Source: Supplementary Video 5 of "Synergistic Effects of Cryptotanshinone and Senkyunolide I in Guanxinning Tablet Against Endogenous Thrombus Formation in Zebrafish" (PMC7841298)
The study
The authors use phenylhydrazine (PHZ), an oxidative chemical, to disturb blood circulation in living zebrafish embryos, and test a two-herb Chinese medicine, its component herbs and single compounds on it.

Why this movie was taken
It is one of a set comparing circulation under different treatments. This embryo is Tg(LCR:eGFP), in which erythrocytes are labelled with eGFP (green). It was given cryptotanshinone (1 µg/ml) plus senkyunolide I (50 µg/ml) for 24 h from 60 h post fertilization, washed, then placed in 0.75 µM PHZ for 12 h. It was anaesthetised in tricaine and imaged on an inverted microscope. Single panel, one whole larva. The methods state 50 frames per second, so 50 frames would be about 1 s; no clock or scale bar is visible. PTU was used to limit pigment.

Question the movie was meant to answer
What does the movement and distribution of labelled blood cells look like in an embryo given both compounds before PHZ?

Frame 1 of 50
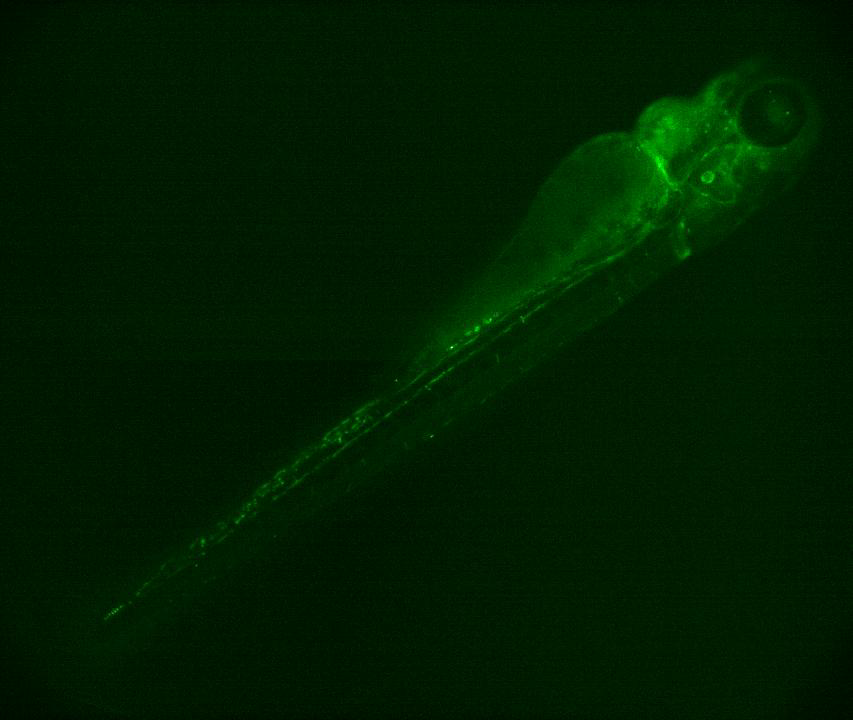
The system is the closed circulation of a zebrafish larva about four days old. The heart, lying ventrally between head and yolk, pumps erythrocytes through the gill arches into the dorsal aorta. They run to the tail, turn into the caudal vein and its plexus, and return through the cardinal veins and the common cardinal vein over the front of the yolk. The globin locus control region drives eGFP in erythroid cells, so the signal reports where red cells are, if the line match is right. The faint glow of yolk, head and ear is probably autofluorescence and scattered light.

PHZ oxidises haemoglobin and damages red-cell membranes. In other zebrafish work, this leaves cells stuck in the tail veins and fewer reaching the heart. The experiment asks whether pretreatment with both compounds leaves circulation running.

Here, red cells occupy the whole loop. Two parallel tracks fit the aorta and vein along the trunk, scattered cells mark the caudal venous bed almost to the tail tip, and a dense band at the heart's inflow suggests venous blood is reaching it. The heart region also carries a diffuse signal, consistent with blood in its chambers. One frame cannot separate flowing cells from lodged ones; the clustered tail cells could be either.

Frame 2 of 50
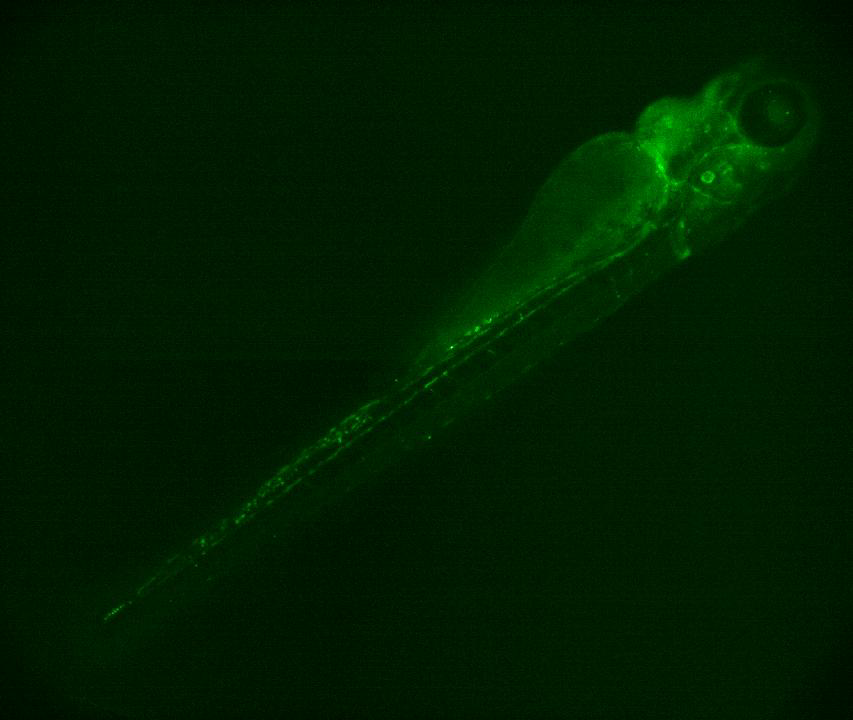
The heart is moving blood around the whole loop. Red cells in the inflow at the front of the yolk have rearranged: the narrow, dense band of the last frame is now broader and patchier, and signal has spread from it into the base of the heart, where there was a darker gap. This fits venous blood entering the atrium as it relaxes, though a shift of the beating wall could also bring blood into view. Two frames cannot settle the phase of the beat.

The beaded pattern of cells in the trunk has shifted as a unit, which gives direction: aortic cells have moved tailward by about 0.8% of body length, and those in the vein beside it headward by about 1.5%. That the vein is the faster of the two suggests the aorta is in the slow part of its cycle. Cells along the ventral edge of the tail have also moved headward, so the caudal vein is draining.

A row of bright spots ventral to the vein, behind the yolk, has not moved. These could be lodged red cells, or autofluorescence from the gut. The tail-tip cluster also stays put, but it lies just beyond the point where aorta meets vein, so blood can turn back without passing it.

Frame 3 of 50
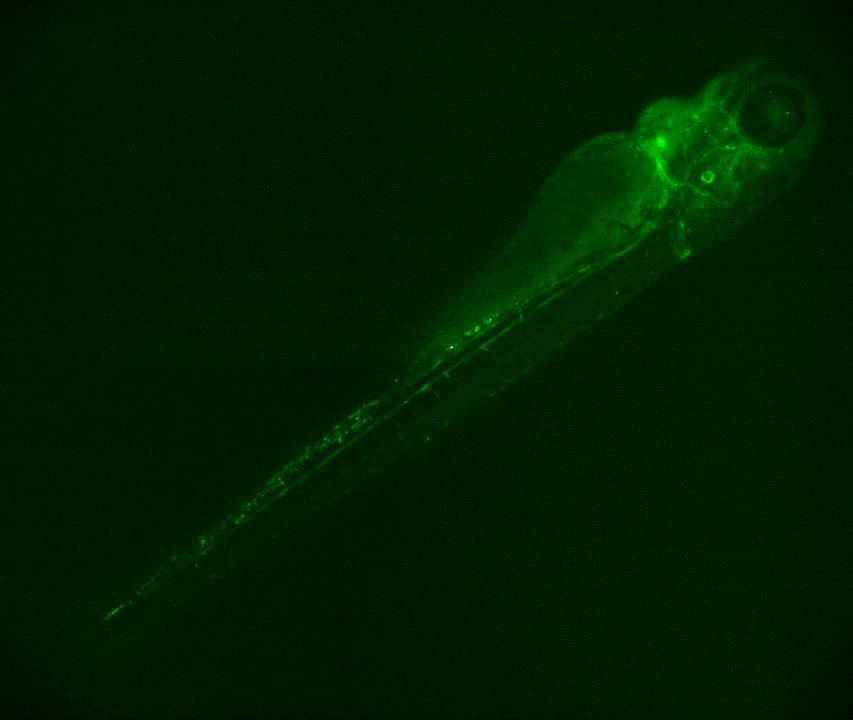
The heart is probably now driving a pulse of blood into the aorta. Along the dorsal of the two trunk tracks, the separate red cells of the last frame have merged into a nearly continuous line, as expected when cells travel far enough during one exposure to blur into streaks, and their tailward step has grown by about half. The vein beside it stays more broken and keeps almost the same headward pace, so the pulse is arterial and has been damped before blood reaches the veins. Short spurs on the aorta's dorsal side fit red cells at the mouths of segmental arteries.

At the heart's base, the diffuse signal has condensed into a compact bright spot just beyond the inflow. Red cells may be concentrated in the atrium or at its junction with the ventricle, but wall movement bringing blood into focus could look similar.

The tail holds two populations. Cells in the caudal vein move headward again, so venous return from the tail is real. Dots between this vein and the aorta stay fixed. They could be lodged by PHZ damage, or erythroid cells maturing in the caudal haematopoietic tissue, where early red cells differentiate (PMC8508994). The spots behind the yolk also hold their places.

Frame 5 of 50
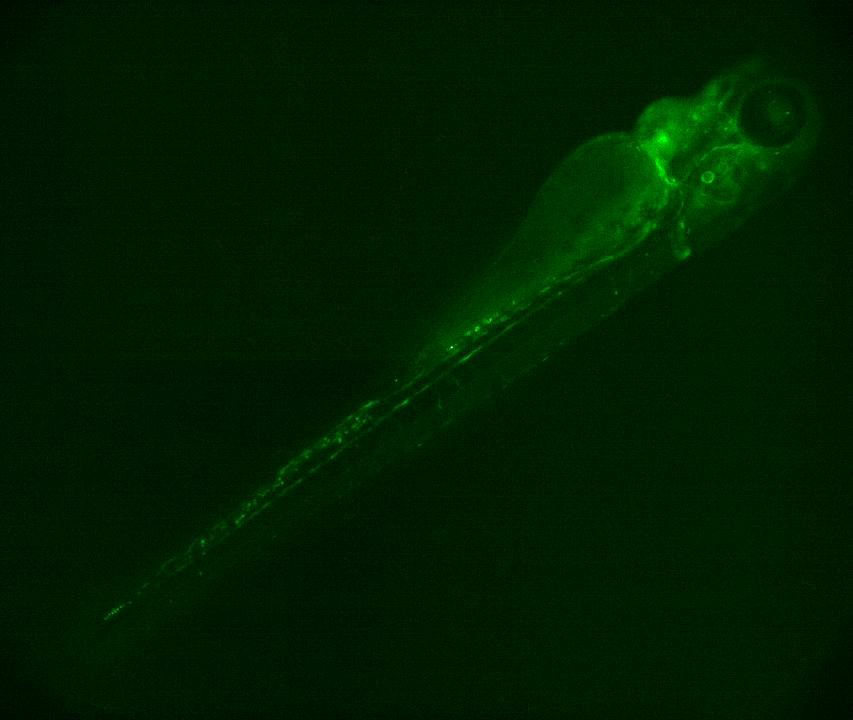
The arterial pulse has peaked and is easing while venous blood still fills the heart. Aortic cells made their longest step so far just after the last frame, about 2% of body length, and then slowed. Along the rear trunk and tail, the nearly continuous line of red cells has broken into separate dashes, and the spurs at the segmental arteries have faded. The dashes are still elongated, so cells are still moving, but more slowly.

At the heart, the compact spot has shifted slightly away from the inflow and gained a broader halo. This fits red cells spreading into an expanding atrium, though wall motion could contribute. Cells in the inflow vein have regrouped into a brighter column with a hooked dorsal end, and a head vessel near the ear now forms a clearer line, so cells are moving in the head too.

Along the ventral edge of the caudal vein, separate dots have merged into a short line, as cells there keep moving toward the head at an almost unchanged pace. The vein therefore drains steadily through the arterial pulse. The spots behind the yolk and the tail-tip cluster stay put.

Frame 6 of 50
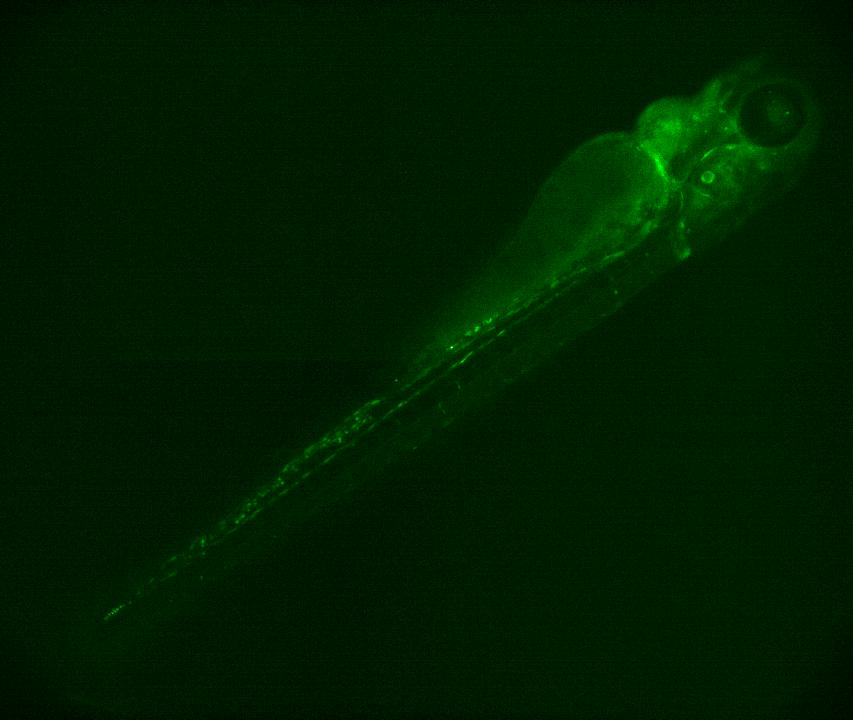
The heart is probably moving blood onward from its inflow side, with red cells passing from the atrium or atrioventricular junction into the ventricle. The compact spot at the heart's base is gone, and a broader, dimmer patch lies deeper in the heart, farther from the inflow. A packed group of cells dispersing into a larger chamber would look like this, though wall motion or a focus change could contribute. This makes the earlier idea of an expanding atrium less secure, since the halo may have been the start of this transfer.

Red cells still pack the inflow vein over the front of the yolk in a dense column, but its hooked dorsal end has faded, so the supply there is changing. Beside the ear, cells in the head vessel now form a short, bright streak, supporting continued cranial flow.

Along the yolk, the aorta's line has broken into dashes, extending the easing seen farther back. The spots behind the yolk and the tail-tip cluster remain fixed.

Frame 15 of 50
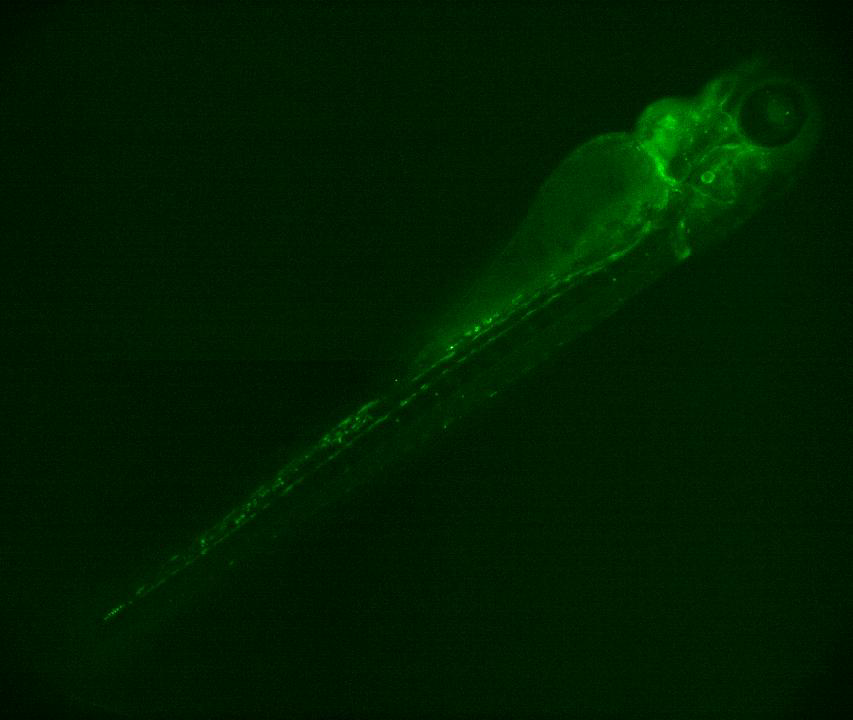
The heart is beating repeatedly, and the sequence now supports atrial filling followed by transfer to the ventricle. Red cells gathered into a compact spot near the inflow, brightened over about three frames, then dispersed within one or two, leaving a patch deeper in the heart and a broader one against the inflow. This repeated build-up and release is hard to explain by focus drift, though wall motion may still contribute. The spot returns about every five frames. At 50 frames per second that would be about 10 beats per second, far above the usual two to three, so the frames are probably spaced more widely than stated.

The rhythm itself is sampled fairly. Aortic cells always move tailward, with steps of about 0.5 to 2% of body length that rise and fall once per heart cycle. If whole beats were skipped between frames, each step would average over a beat and vary little. Flow therefore slows between beats without stopping.

The inflow vein stays densely supplied and is now wider toward its dorsal end, and cells in the caudal vein move headward in every frame, direct evidence of continued venous return. The spots behind the yolk and the tail-tip cluster remain fixed, so local stasis is still possible.

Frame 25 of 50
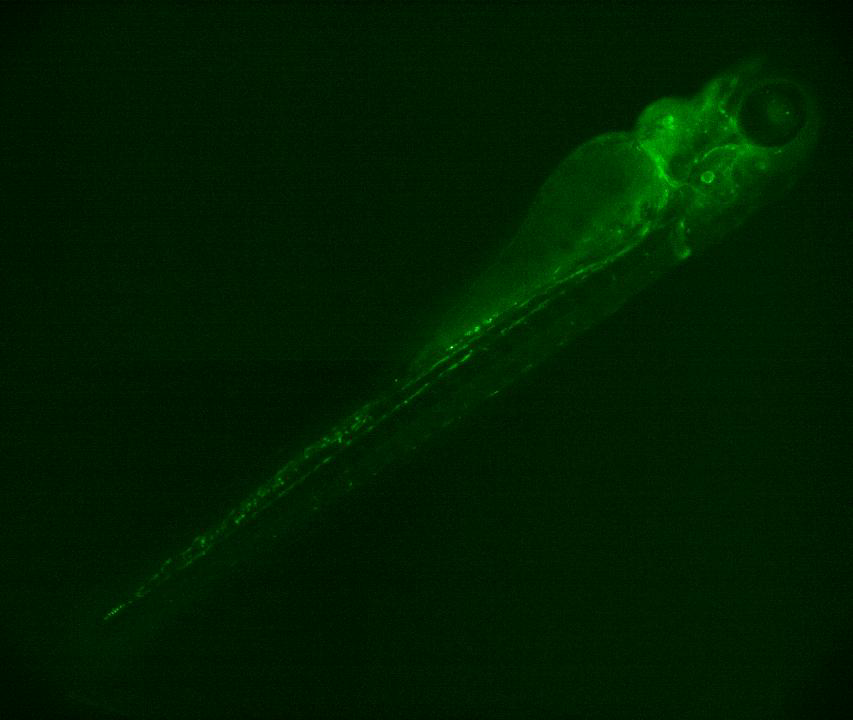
The heart keeps the same sequence over about two more cycles, and the aorta now shows how the chambers alternate. While red cells collect in a compact spot beside the inflow, the aorta's cells make their longest steps and blur into streaks, and faint curved streaks appear in the segmental vessels of the dorsal trunk. The spot then shifts away from the inflow and gives way to a patch deeper in the heart, as the aortic streaks shorten to dashes. Aortic flow is slowest as the deep patch is brightest. This fits a ventricle that ejects while the atrium refills, then is loaded by atrial contraction.

The segmental streaks show that cells reach small trunk vessels. The inflow column is thinner than at a similar stage before, probably from uneven packing of cells between beats, since it remains continuous and both trunk and caudal veins keep their pace. Overall the circulation is steady, with no sign of failing. The spots behind the yolk and the tail-tip cluster are still fixed, so local stasis remains unresolved.

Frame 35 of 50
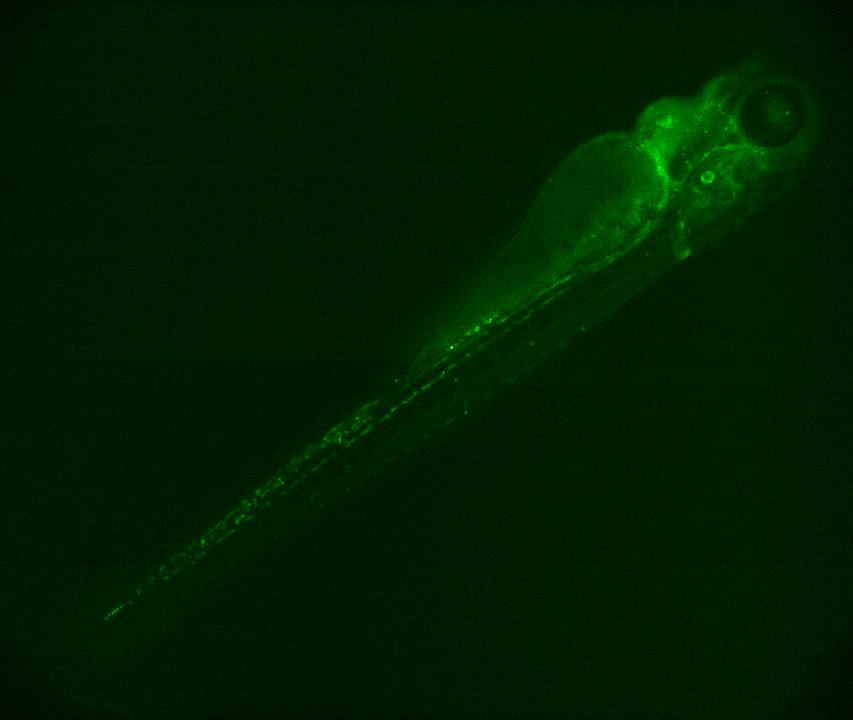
The circulation is holding steady: over about two more cycles the heart repeats its filling and transfer with the same timing. Red cells gather against the inflow, become a dense spot that moves away from it, then disperse within a frame or so into the fainter patch now lying deeper in the heart. The aorta still streaks while the spot builds and breaks into dashes as the spot disperses, so each beat keeps delivering cells to the trunk.

The inflow column is broad and packed again, running farther along the front of the yolk. Its earlier thinning was therefore not a falling supply. Its shape changes from frame to frame, probably as clumps of cells arrive unevenly from the head and trunk veins.

The caudal vein moves its cells headward by about 0.8% of body length per frame, roughly two thirds of the trunk vein's pace and with little pulse. Many of the separate dots between it and the aorta do not move at all, so they lie outside the through-flow, either lodged or resident in the haematopoietic tissue. The spots behind the yolk and the tail-tip cluster stay fixed too. Blood therefore keeps returning past these cells, but this embryo alone cannot show that pretreatment is the reason.

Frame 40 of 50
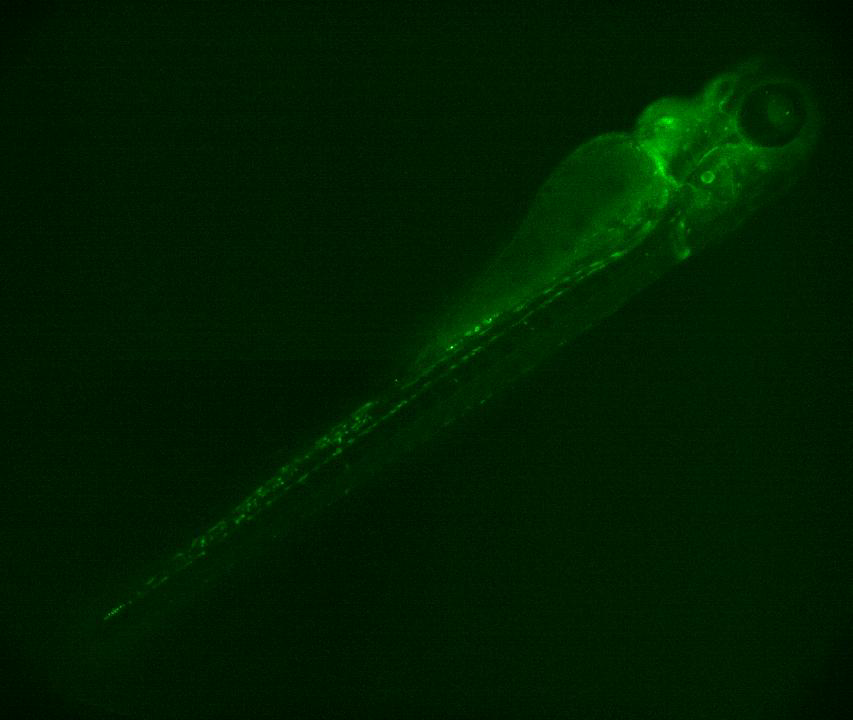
The circulation remains steady: the heart completes roughly one more filling-and-transfer cycle and again holds red cells deep in the heart, probably in the ventricle. Those cells now form a compact, bright streak rather than the looser patch seen at a similar stage before. This probably reflects how cells pack in that beat and how the wall is positioned, since the preceding build-up beside the inflow and its release kept their timing.

The inflow now reveals part of its supply. Its dorsal end bends toward the ear as a line of cells, and cells in this line run toward the inflow. A second curved vessel brings cells forward from the trunk to the same point. This fits the anterior and posterior cardinal veins joining the common cardinal vein, so head and trunk blood both appear to reach the heart; uneven clumps in these tributaries would explain the column's changing shape.

The aorta again passed from long streaks to dashes. The spots behind the yolk, the tail-tip cluster and the fixed dots beside the caudal vein stayed in place, so the stationary cells are neither spreading nor clearing.

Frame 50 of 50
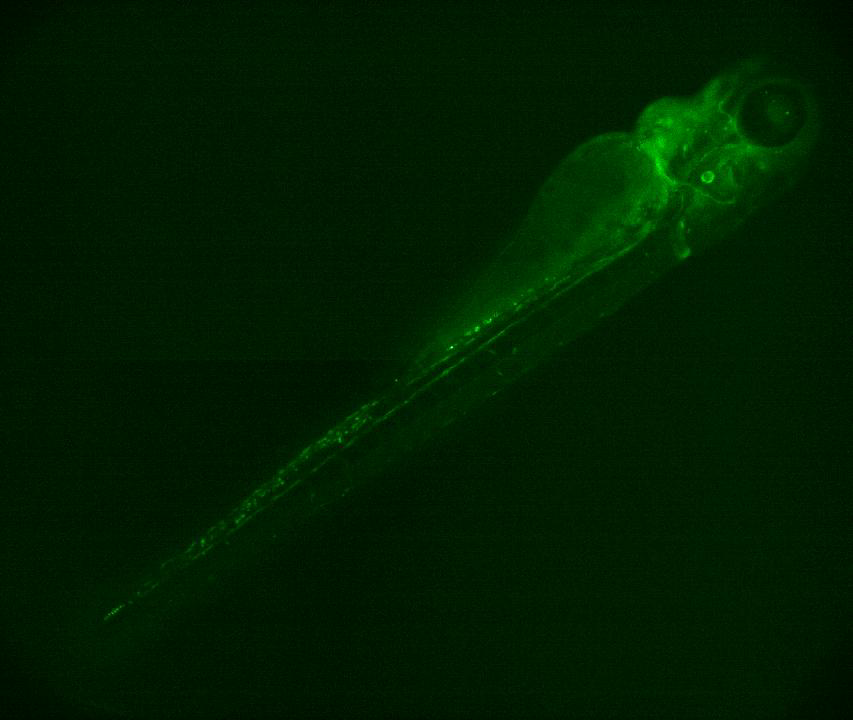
The circulation ends the clip still pumping, caught near the start of another ejection. Since the last note the heart has completed two more cycles, each time building red cells into a dense spot beside the inflow and then dispersing them into a patch deeper in the heart. The latest patch is now dimmer and broken up, a new one is forming near the inflow, and the aortic dashes have become long streaks. This fits a ventricle beginning to empty as the atrium refills, though wall motion also shapes the signal.

The inflow column is still continuous, and its dorsal end now joins a thin curved line of cells passing around the ear. Cells in this line keep moving toward the inflow, which strengthens the case that it receives head blood through the anterior cardinal vein.

The spots behind the yolk and the tail-tip cluster never moved, so lodged cells and autofluorescence both remain possible from this movie alone. The caudal vein still drains headward at its earlier pace. This embryo therefore shows sustained pulsatile flow and venous return after PHZ. Crediting the compounds needs comparison with PHZ-only and untreated embryos.

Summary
The larval heart drives red cells around a closed loop, tailward in the dorsal aorta and headward in the caudal and cardinal veins; cells can be followed moving in both directions. If the line match is right, eGFP marks erythroid cells. Across 50 frames the heart completes about ten cycles, one every 4.7 frames. Red cells gather beside the inflow, probably in the atrium (frame 3), then reappear deeper in the heart, probably in the ventricle (frames 15 and 35). The aorta streaks as cells gather at the inflow and breaks into dashes when they lie deeper, as expected if the ventricle ejects while the atrium refills. Aortic cells advance about 0.5 to 3% of body length per frame, slowing each beat but never stopping; the trunk vein holds near 1.3% and the caudal vein near 0.8%, almost without pulse. The inflow stays supplied, with cells arriving from both head and trunk. At 50 frames per second the heart would beat about ten times per second, which is implausible. At a usual two to three beats per second the clip would span roughly 3.5 to 5 s, but that is a guess.

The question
The movie answers much of it. In this embryo, labelled cells move in pulses through the heart and aorta and return steadily from almost the tail tip. Frames 3 and 50 show long aortic streaks, frames 15 and 35 show dashes, and the kymograph shows regular heart filling to the end. Spots behind the yolk, at the tail tip and between the tail aorta and vein stay fixed from frame 1 to frame 50. In the paper's untreated movie, cells fill the aorta and vein densely and only a few fixed dots lie beside the caudal vein. In its PHZ-only movie, bright stationary cells line the tail vein, tail tip and the trunk behind the yolk, moving cells are few and slow, and no regular heart rhythm stands out. This embryo lies between: flow is kept, but some cells are fixed and the circulating ones are sparse. That is the pattern expected of partial protection, but with one embryo per treatment, no single-compound movie and an uncertain match it does not prove it. Absolute speed needs a reliable clock and scale.

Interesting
First, the inflow and deep heart signals alternate one for one, without a dropped cycle. This suggests intact atrioventricular conduction under PHZ and tricaine. The several-fold swing in aortic step size shows that beats are not being skipped between frames, so I am confident of the alternation, less of the chamber identities. High-speed imaging with a myocardial reporter would test them.

Second, labelled cells in the trunk are sparse enough that gaps separate them in the aorta, whereas the untreated aorta is nearly continuous; the brightness at one place in the tail aorta fluctuates about twice as much here, relative to its mean. PHZ haemolysis or trapping might have thinned the red cells, but variable reporter expression or focus could look the same. Confidence is moderate for the difference, low for the cause. Cell counts in siblings, with a second erythroid marker or haemoglobin stain, would help.

Third, bright spots stay put while flow continues nearby. Those behind the yolk and at the tail tip have counterparts in the PHZ-only movie and in the PHZ movie with the two-herb medicine, but not in the untreated one, which favours lodged red cells bypassed by blood over gut autofluorescence. Dots beside the caudal vein also occur, fewer, without PHZ, so some may be erythroid cells maturing in the caudal haematopoietic tissue (PMC8508994). I am confident they are fixed, less of their identity. An endothelial reporter, non-transgenic siblings and longer imaging would distinguish these.

